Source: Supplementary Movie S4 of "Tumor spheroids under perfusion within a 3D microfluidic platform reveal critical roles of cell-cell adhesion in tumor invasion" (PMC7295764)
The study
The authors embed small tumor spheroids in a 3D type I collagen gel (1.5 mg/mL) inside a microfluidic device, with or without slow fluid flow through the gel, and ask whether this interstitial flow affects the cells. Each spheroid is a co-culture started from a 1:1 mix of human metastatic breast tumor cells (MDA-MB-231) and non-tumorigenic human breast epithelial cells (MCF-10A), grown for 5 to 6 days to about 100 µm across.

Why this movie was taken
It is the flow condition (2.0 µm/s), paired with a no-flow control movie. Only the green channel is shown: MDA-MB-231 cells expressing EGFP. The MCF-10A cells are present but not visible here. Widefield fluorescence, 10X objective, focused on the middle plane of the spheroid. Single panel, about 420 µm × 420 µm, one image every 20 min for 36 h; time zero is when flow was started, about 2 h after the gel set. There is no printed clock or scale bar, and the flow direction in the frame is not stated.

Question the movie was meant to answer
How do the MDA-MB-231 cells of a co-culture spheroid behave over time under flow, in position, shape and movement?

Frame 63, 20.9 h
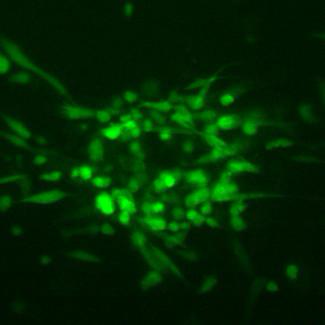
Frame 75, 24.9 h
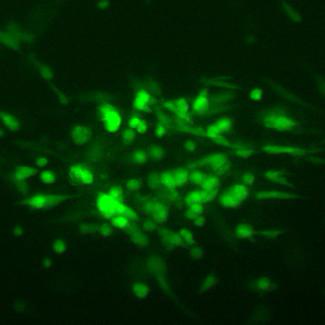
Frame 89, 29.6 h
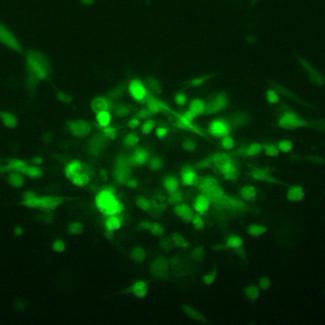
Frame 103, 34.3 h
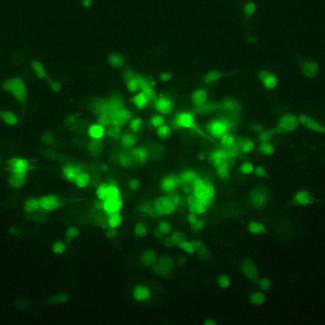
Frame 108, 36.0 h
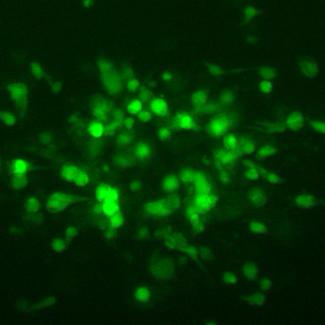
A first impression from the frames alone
Rounding and slowing come together late, across many separated cells. Frames: spindles on several flanks shorten or round after about 25 h. The notes measure a fall in elongated share from about 35% to under 20%, with step speed falling from about 8 to 5.5 µm/h. Knowledge: a mesenchymal-to-amoeboid switch in this line can produce rounder and faster cells under shear. Inference: round but slower does not fit a productive amoeboid switch. Shared loss of traction, softened or degraded collagen, medium depletion, phototoxicity or a drop in flow fits better. Separated cells changing in the same period points to a shared cue or accumulated time.

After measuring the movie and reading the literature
Tumour cells under flow slow, then round up
In the one spheroid filmed under flow, breast cancer cells in the gel gradually slowed and, after about 23 hours, lost their spindle shapes, so that the cells were fastest early but roundest late; why this happens was not tested.

What is missing comes first: the movies contain one flow spheroid, one focal plane, and no image of collagen, traction or viability. The cause is untested, and a repeat cannot be checked.

The observation itself is there. The share of spindle-shaped cancer cells stays at 0.32-0.35 until about 23 h and falls to 0.09 by 36 h, on all four flanks and at three segmentation thresholds. Hourly displacement falls from 7.5 to 3.4 µm/h. It falls away from the frame edge, and in 12 of 18 cells followed through the transition; six did not slow. Two no-flow spheroids keep their spindles to the end.

Following single spindles is harder. Of 33 elongated tracks, 28 were lost before 28 h. Four of the five kept became round, against none of eleven kept without flow. By eye, about five of six spindles on two flanks compacted. The population change is therefore firmer than the conversion of individual cells.

The two changes overlap but are not one event. About a third of the slowing (5-52%) precedes rounding. Round cells slow on their own, 7.0 early to 3.6 µm/h late (38 and 53 tracks). Rounding events bring no significant drop (13 of 23, p=0.13), and shape and speed changes do not correlate across 18 cells. Late round cells are not proven slower than late long ones (p=0.19, only 8 long).

The slowing is not purely a flow effect. No-flow medians also fall, 3.1 to 1.8 and 3.4 to 2.6 µm/h. What flow adds is an early excess that shrinks: late speed remains above one no-flow spheroid (p=4e-5) and is not distinguishable from the other (p=0.16). MCF-10A cells of the same spheroid slow too (11 of 14).

The first reader was right that round and slower does not fit a faster amoeboid state. Of its listed causes, time, light or medium alone do not explain the rounding, and lost flow predicts the opposite shape. Softened collagen or reduced traction remain, as inference.

The source paper shows the 36 h shapes (Figs 3, 4) and speed averaged over tracks (Fig 5), and plots neither against time; its supplement figures could not be opened. Its averages are not contradicted. What is left as new is the order of events in this spheroid: fastest early, roundest late. Related papers report soft collagen with round cells, remodelling with changing phenotype, and quick amoeboid change under 2D flow. Searches found no such time course, within their limits.

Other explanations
1. Productive amoeboid switch to faster cells: late round tracks (53) 3.6 µm/h against early round tracks (38) 7.0, p=2e-7. But late round versus late long (53 vs 8 tracks, 3.6 vs 5.0) is not significant, p=0.19, so it is not shown that round cells are slower than long ones at the same time. About 10%.
2. Flow loss: no-flow cells are 0.54-0.66 elongated at the end, so losing flow should lengthen cells; flow not logged. About 10%.
3. Time, light or medium alone: fails for rounding (0 of 2 no-flow spheroids), but explains part of the slowing, since no-flow populations slow too. 20% as main cause of slowing; 10% of rounding.
4. Crowding: late local density and red signal correlate with speed at rho +0.14 and +0.12, the wrong sign. About 5%.
5. Early outward dispersal fading: radial velocity 1.4 to 0.5 µm/h while speed falls 2.8 and straightness 0.68 to 0.63. Contributes.
6. Edge loss, focus, tracking; not the main cause. Track loss is high in all movies (28/33 flow; 21/28 and 34/41 no-flow), and z-orientation cannot be tested in one plane. 10%.
7. Cell death: no wholesale fragmentation on the flanks viewed; viability untested.

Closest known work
Nearest: PMC7295764 (source, opened): same spheroid, end-state rounding and mean speed; left as new is only the timing, in one spheroid.
PMC12369984 (opened, passages): MDA-MB-231 spheroids in 1.5 mg/ml collagen, no flow; phenotype switching over 24 h, transition rates changing by matrix remodelling; filopodial cells predominate, opposite here.
PMC6853323 (opened, passages): single MDA-MB-231; soft collagen fibres give round non-invasive cells; no flow, no late transition.
PMC9065582 (opened, passages): MDA-MB-231 adherent in flow slides; one cell turns amoeboid within minutes and speed rises over 6 h; here change is late, in 3D.
PMC10350096 (opened, passages): spheroids under compression, time-dependent speed; different force.
The authors' earlier single-cell flow study (ref 16) was not found by search and not read.

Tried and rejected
Rejected as main cause: repeated frames, bleaching, defocus, drift, threshold choice, edge loss, local crowding, and shape mix as the reason for slowing (predicts 6.4, observed 3.4 µm/h). Results against or not supporting my reading: 6 of 18 flow tracks did not slow; paired aspect ratio p=0.26; shape and speed changes uncorrelated; rounding events 13 of 23 slower, p=0.13; late round versus long p=0.19; within-cell round/long comparison 6 and 8 cells, p=0.44 and 0.15; late flow versus S1 p=0.16; no-flow populations slow too; 28 of 33 elongated tracks lost.

